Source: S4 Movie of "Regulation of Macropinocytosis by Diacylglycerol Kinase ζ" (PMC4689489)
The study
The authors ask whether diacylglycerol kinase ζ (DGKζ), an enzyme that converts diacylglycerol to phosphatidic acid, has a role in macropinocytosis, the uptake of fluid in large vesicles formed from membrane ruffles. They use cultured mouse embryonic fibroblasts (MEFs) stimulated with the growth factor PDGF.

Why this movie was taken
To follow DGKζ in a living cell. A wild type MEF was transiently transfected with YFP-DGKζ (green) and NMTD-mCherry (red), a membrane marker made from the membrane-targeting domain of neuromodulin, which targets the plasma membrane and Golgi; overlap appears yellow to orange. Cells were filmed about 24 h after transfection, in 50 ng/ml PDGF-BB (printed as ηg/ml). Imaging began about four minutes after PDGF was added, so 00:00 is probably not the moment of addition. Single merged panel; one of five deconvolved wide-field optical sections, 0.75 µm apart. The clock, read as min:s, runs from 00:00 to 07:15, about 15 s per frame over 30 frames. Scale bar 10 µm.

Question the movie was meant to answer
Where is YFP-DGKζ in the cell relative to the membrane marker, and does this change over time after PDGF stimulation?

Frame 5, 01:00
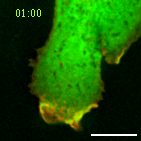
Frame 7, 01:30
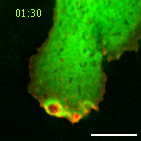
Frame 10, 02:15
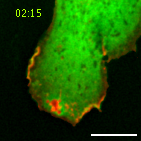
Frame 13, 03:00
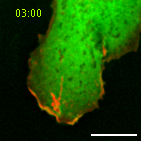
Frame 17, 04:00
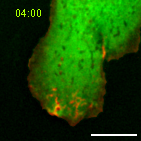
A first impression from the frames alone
A straight membrane thread grows from the former cup, stalls, shortens and breaks into pieces. Seen: a marker-rich thread without DGKζ appears at 02:15 and is about 5 µm long by 03:00, with a shorter arm diverging from the same cluster. Its tip advances in steps (roughly 1 µm, almost none, then nearly 2 µm per 15 s), draws back slightly at 03:15, and at 03:30 a distal piece is separate; a lone dot lies near that place at 03:45. Inference: stepwise growth and loss of a distal piece fit a tubule pulled along a track and then cut by fission. Established: macropinosomes recycle membrane by tubulation, but unsealed cups can also tubulate, so this does not prove closure.

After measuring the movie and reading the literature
Membrane tube grows from a collapsing drinking vesicle
In one event in one fibroblast, as a fluid-filled pocket shrank, a thin membrane tube grew about 5 µm from it toward the cell body, pulled back, developed a gap and vanished within about 90 seconds, much as is already described for such pockets.

When a fibroblast drinks, a ruffle closes into a cup and the cup becomes a macropinosome. This report concerns one such cup in one cell. No microtubule, fission or dye experiment accompanies the movie, so pulling, cutting and sealing are untested.

The cup becomes a round, green-free hollow with a marker wall by 01:30. Its green-free area falls from about 3.2 µm² at 01:45 to 0.6 µm² at 02:45, then reads somewhat higher as a ruffle crosses, so loss of focus may contribute. During this collapse the thread appears.

The thread is real. Its red contrast far exceeds that of 304 shifted control lines, and there is no drift. It is nearly straight, near the resolution limit in width, and about 4.8 µm long at 03:00. Its tip moves +1.1, 0.0, +1.65 and -0.7 µm in successive 15 s intervals, close to the first reader's numbers. The 'stall' is partly a sideways hook, and three growth intervals cannot separate stepping from variable speed. The thread is not enriched in DGKζ, but neither is it significantly depleted.

The ending is less clear than reported. At 03:30 there is a gap and a piece about 1.7 µm long beyond it, but the dip is only modestly deeper than dips in earlier frames (0.42 of the median against 0.57-0.80). By 03:45 about 80% of the distal signal has gone. The dot then seen proves nothing, since dots lay on the same line in 13 of 23 thread-free frames. Fission and retraction or loss of focus are about equally likely.

In S5, a cell with YFP alone, one cup collapses into a cluster with threads pointing inward, detected in 7 of 7 frames from 04:15 to 05:45. They are blurrier and do not visibly break. This suggests that DGKζ overexpression is not needed.

The best explanation is routine tubulation of a collapsing young macropinosome. Microtubule pulling is inferred from straightness, direction and vesicles on the thread's extension. A surface crease is less likely, because of the free moving end and the lack of DGKζ seen on ruffles.

The authors say closed macropinosomes 'often extend tubules', as unpublished observations; Figures 4 and 5 and S1 Fig do not show the thread. The nearest paper opened describes Rab10 tubules growing centripetally from unsealed macrophage cups whose body disappears; SNX5 tubules on sealed ones are also known. What is new is one further example, in a fibroblast. Whether this cup was sealed remains open.

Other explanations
1) Tubulation from an UNSEALED cup, as for Rab10 tubules in RAW264 cells: about 30% within the tubulation reading. For: the body largely disappears in 1-2 min with no lasting large macropinosome, as described there. Against: a round green-free hollow with marker wall (frames 7-9) splits into small ringed vesicles, which looks closed. Undecided without a dye.
2) Dorsal surface crease or fold: about 10%. For: ruffles sweep the base at 03:00-03:30; single section; the straight-line detector also picks up ruffle edges. Against: free end that advances and retracts, width near the optical limit, no DGKζ enrichment although ruffles here are green-bright.
3) Retraction or leaving the focal plane rather than fission: about 50% for the break alone. For: abrupt loss, kinked stump, shallow dip.
4) Vesicle blurred along a track: about 3%. Against: attached and continuous in four to five frames.
5) Noise or deconvolution artefact: <2%.
'Stepwise' growth rests on three 15 s intervals of one thread and cannot be told from variable speed.

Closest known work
NEAREST: PMC8203412 (opened): in RAW264 macrophages at 15 s intervals, a few Rab10 tubules extend from one peripheral premacropinosome toward the cell centre along microtubules and the body shrinks and disappears; FM4-64 shows the cups are open. Same geometry and shrinkage; differs in cell type, optogenetic Rac1, marker, and proof of openness.
PMC2576169 (opened): summarises Kerr 2006 (not opened): SNX5 tubules extend and depart from newly formed macropinosomes after EGF and travel on microtubules. Differs in cell type and marker.
PMC8325962 (opened): JIP4/Phafin2 tubules on early, not nascent, macropinosomes in RPE-1 cells.
PMC9203271 (opened): macrophage macropinosomes shrink to about 20% volume from 5 to 15 min after M-CSF by ion efflux; slower than the void loss here.
PMC9630563 (abstract only): review of macropinosomes fragmenting into tubules and vesicles.
LEFT AS NEW: only one more example, in a PDGF-stimulated MEF with a palmitoylated membrane marker.

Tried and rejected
Noise: rejected by 304 shifted-line nulls. Drift: rejected. DGKζ exclusion: not significant. Tracing the 03:45 dot to the thread: rejected as non-specific, dots on the line in 13 of 23 thread-free frames. Break as a sharp outlier: only modestly supported, 0.42 vs 0.57-0.80. Blind straight-line count: finds the thread but too unspecific for a rate (33 hits in S4, 121 in S5, many on ruffles, the junction or the scale bar). Phase-contrast S2: unsuitable.

